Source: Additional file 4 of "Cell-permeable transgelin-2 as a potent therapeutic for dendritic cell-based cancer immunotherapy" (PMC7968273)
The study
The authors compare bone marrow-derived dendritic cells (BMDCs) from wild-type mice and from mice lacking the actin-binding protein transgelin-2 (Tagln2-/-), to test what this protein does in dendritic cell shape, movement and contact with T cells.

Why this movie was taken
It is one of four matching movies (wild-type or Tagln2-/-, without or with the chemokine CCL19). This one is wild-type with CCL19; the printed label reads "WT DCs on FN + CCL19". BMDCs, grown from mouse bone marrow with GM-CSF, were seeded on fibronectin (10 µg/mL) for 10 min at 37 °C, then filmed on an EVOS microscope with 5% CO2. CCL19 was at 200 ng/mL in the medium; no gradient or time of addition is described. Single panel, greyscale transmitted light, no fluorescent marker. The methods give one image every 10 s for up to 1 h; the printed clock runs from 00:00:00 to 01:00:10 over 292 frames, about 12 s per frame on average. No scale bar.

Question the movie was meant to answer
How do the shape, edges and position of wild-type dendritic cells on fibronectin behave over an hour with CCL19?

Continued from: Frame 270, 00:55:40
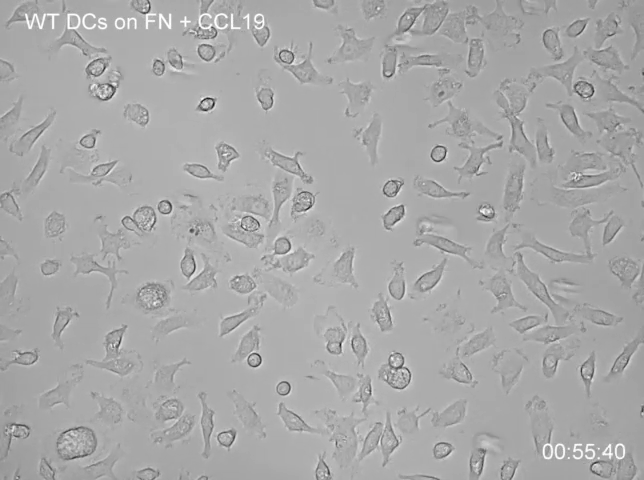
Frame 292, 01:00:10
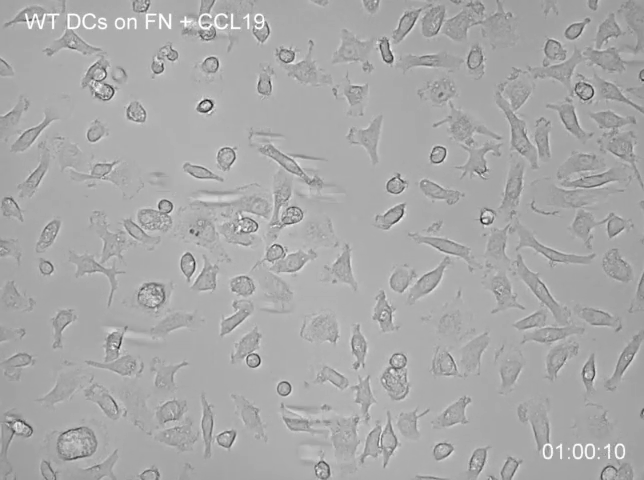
The cells end the hour still switching between grip and contraction. Above the central group, the cell that had become angular draws in its corners and is round by 00:58:40, as expected if cortical tension again exceeds adhesion. The nearby spindle stretches and narrows while its lower end opens ragged membrane, so protrusion outpaces body travel. Beside it, the granular crawler elongates by 00:59:20, then compacts against the spread cell next to it, a short step probably completed by rear contraction.

Left of the centre, the granular sphere spreads into a ragged oval that reaches its small, round partner, which itself stays round and still, while the elongated cell on its other side lengthens. Rounding that lasted several minutes has thus reversed again. The suspected uptake pair turns bright and irregular again, so engulfment stays unresolved.

More unfocused cells cross the field, and their streaks lie along nearly one axis while attached cells stay sharp, which supports carriage by medium flow. Gripping cells show no common heading; CCL19's contribution needs a matching movie without it.

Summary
Wild-type dendritic cells move by balancing actin-driven protrusion, integrin grip on fibronectin and myosin II contraction; these mechanisms are known from other work and not labelled here. At 00:00:00 most cells are already spread, as spindles, ragged forms, very thin cells or rounds. Over the hour they cycle between these states out of step. One cell rounds by 00:01:50 and respreads by 00:04:50; another rounds by 00:07:30, then advances about one body length by 00:11:10. A third becomes a sphere at 00:24:00 and only partly repolarises by 00:40:40. Many fans and processes form and withdraw without carrying the body, so protrusion often fails to become travel. The most persistent crawler is a large granular cell that comes in from the lower edge, covers about three of its own diameters between 00:04:50 and 00:45:20, and meets two neighbours on the way. Contacts are equally reversible: the granular crawler joins a neighbour by 00:32:00, leaves it by 00:36:30 and reaches a spindle by 00:49:00. Drifting cells are seen early, and one lands, ruffles and spreads between 00:06:30 and 00:18:10; drift becomes frequent from about 00:37:00 and is heaviest near the end. The single frame at 00:28:10 comes from another of the paper's movies, printed "Tagln2 KO DCs on FN + CCL19", and must be left out.

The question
The movie answers the descriptive question partly. With CCL19, shape and edges are highly dynamic: cells round, respread, ruffle and retract over minutes (00:01:50, 00:04:50, 00:08:40, 00:27:50). Position changes much less. Among 73 automatically tracked cells, the median net shift over about 20 minutes is roughly a third of a body length, and about one in ten exceeds a full length. Headings are spread evenly, so nothing suggests steering. Most other large displacements are probably passive drift (00:36:30, 00:45:20, 01:00:10). Speeds cannot be given without a scale bar. Effects of CCL19 or transgelin-2 cannot be judged from this movie alone. The matching movies need care, because the one that supplied the stray frame is captioned wild-type without CCL19 but printed as knockout with CCL19.

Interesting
1. Some small round cells, including two in the lower middle of the field, stay round and nearly fixed from 00:00:00 to 01:00:10, while neighbours cycle. A third that looked the same held its place until about 00:38:00, then slipped and drifted away by 00:46:10. Such cells may rest on the surface with little grip, and could be immature, dying or a different cell type. The persistence is clear; the cause is a guess. Viability dye with CD11c, MHC II and CCR7 staining would test it.

2. A round cell lies against or over a flat central neighbour throughout, alternating between a crisp outline and bright, irregular patches (00:18:10, 00:21:30, 00:50:40, 00:55:40). By 00:01:50 the flat cell alone had contracted into bright knobs beside the round one and later respread, so overlap with a contracting cell seems likelier than engulfment, with moderate confidence. Membrane labels, a pH-sensitive dye and confocal sections would decide.

3. A very large, granular, rounded cell at the lower left hardly changes position or outline, whereas the smaller granular cell at lower centre is the hour's most persistent crawler. Granular, macrophage-like appearance therefore does not predict immobility. The large one could be a fused or macrophage-like cell that adheres without polarising; its identity is uncertain. Nuclear staining plus F4/80, CD11c and actin labelling would test this.

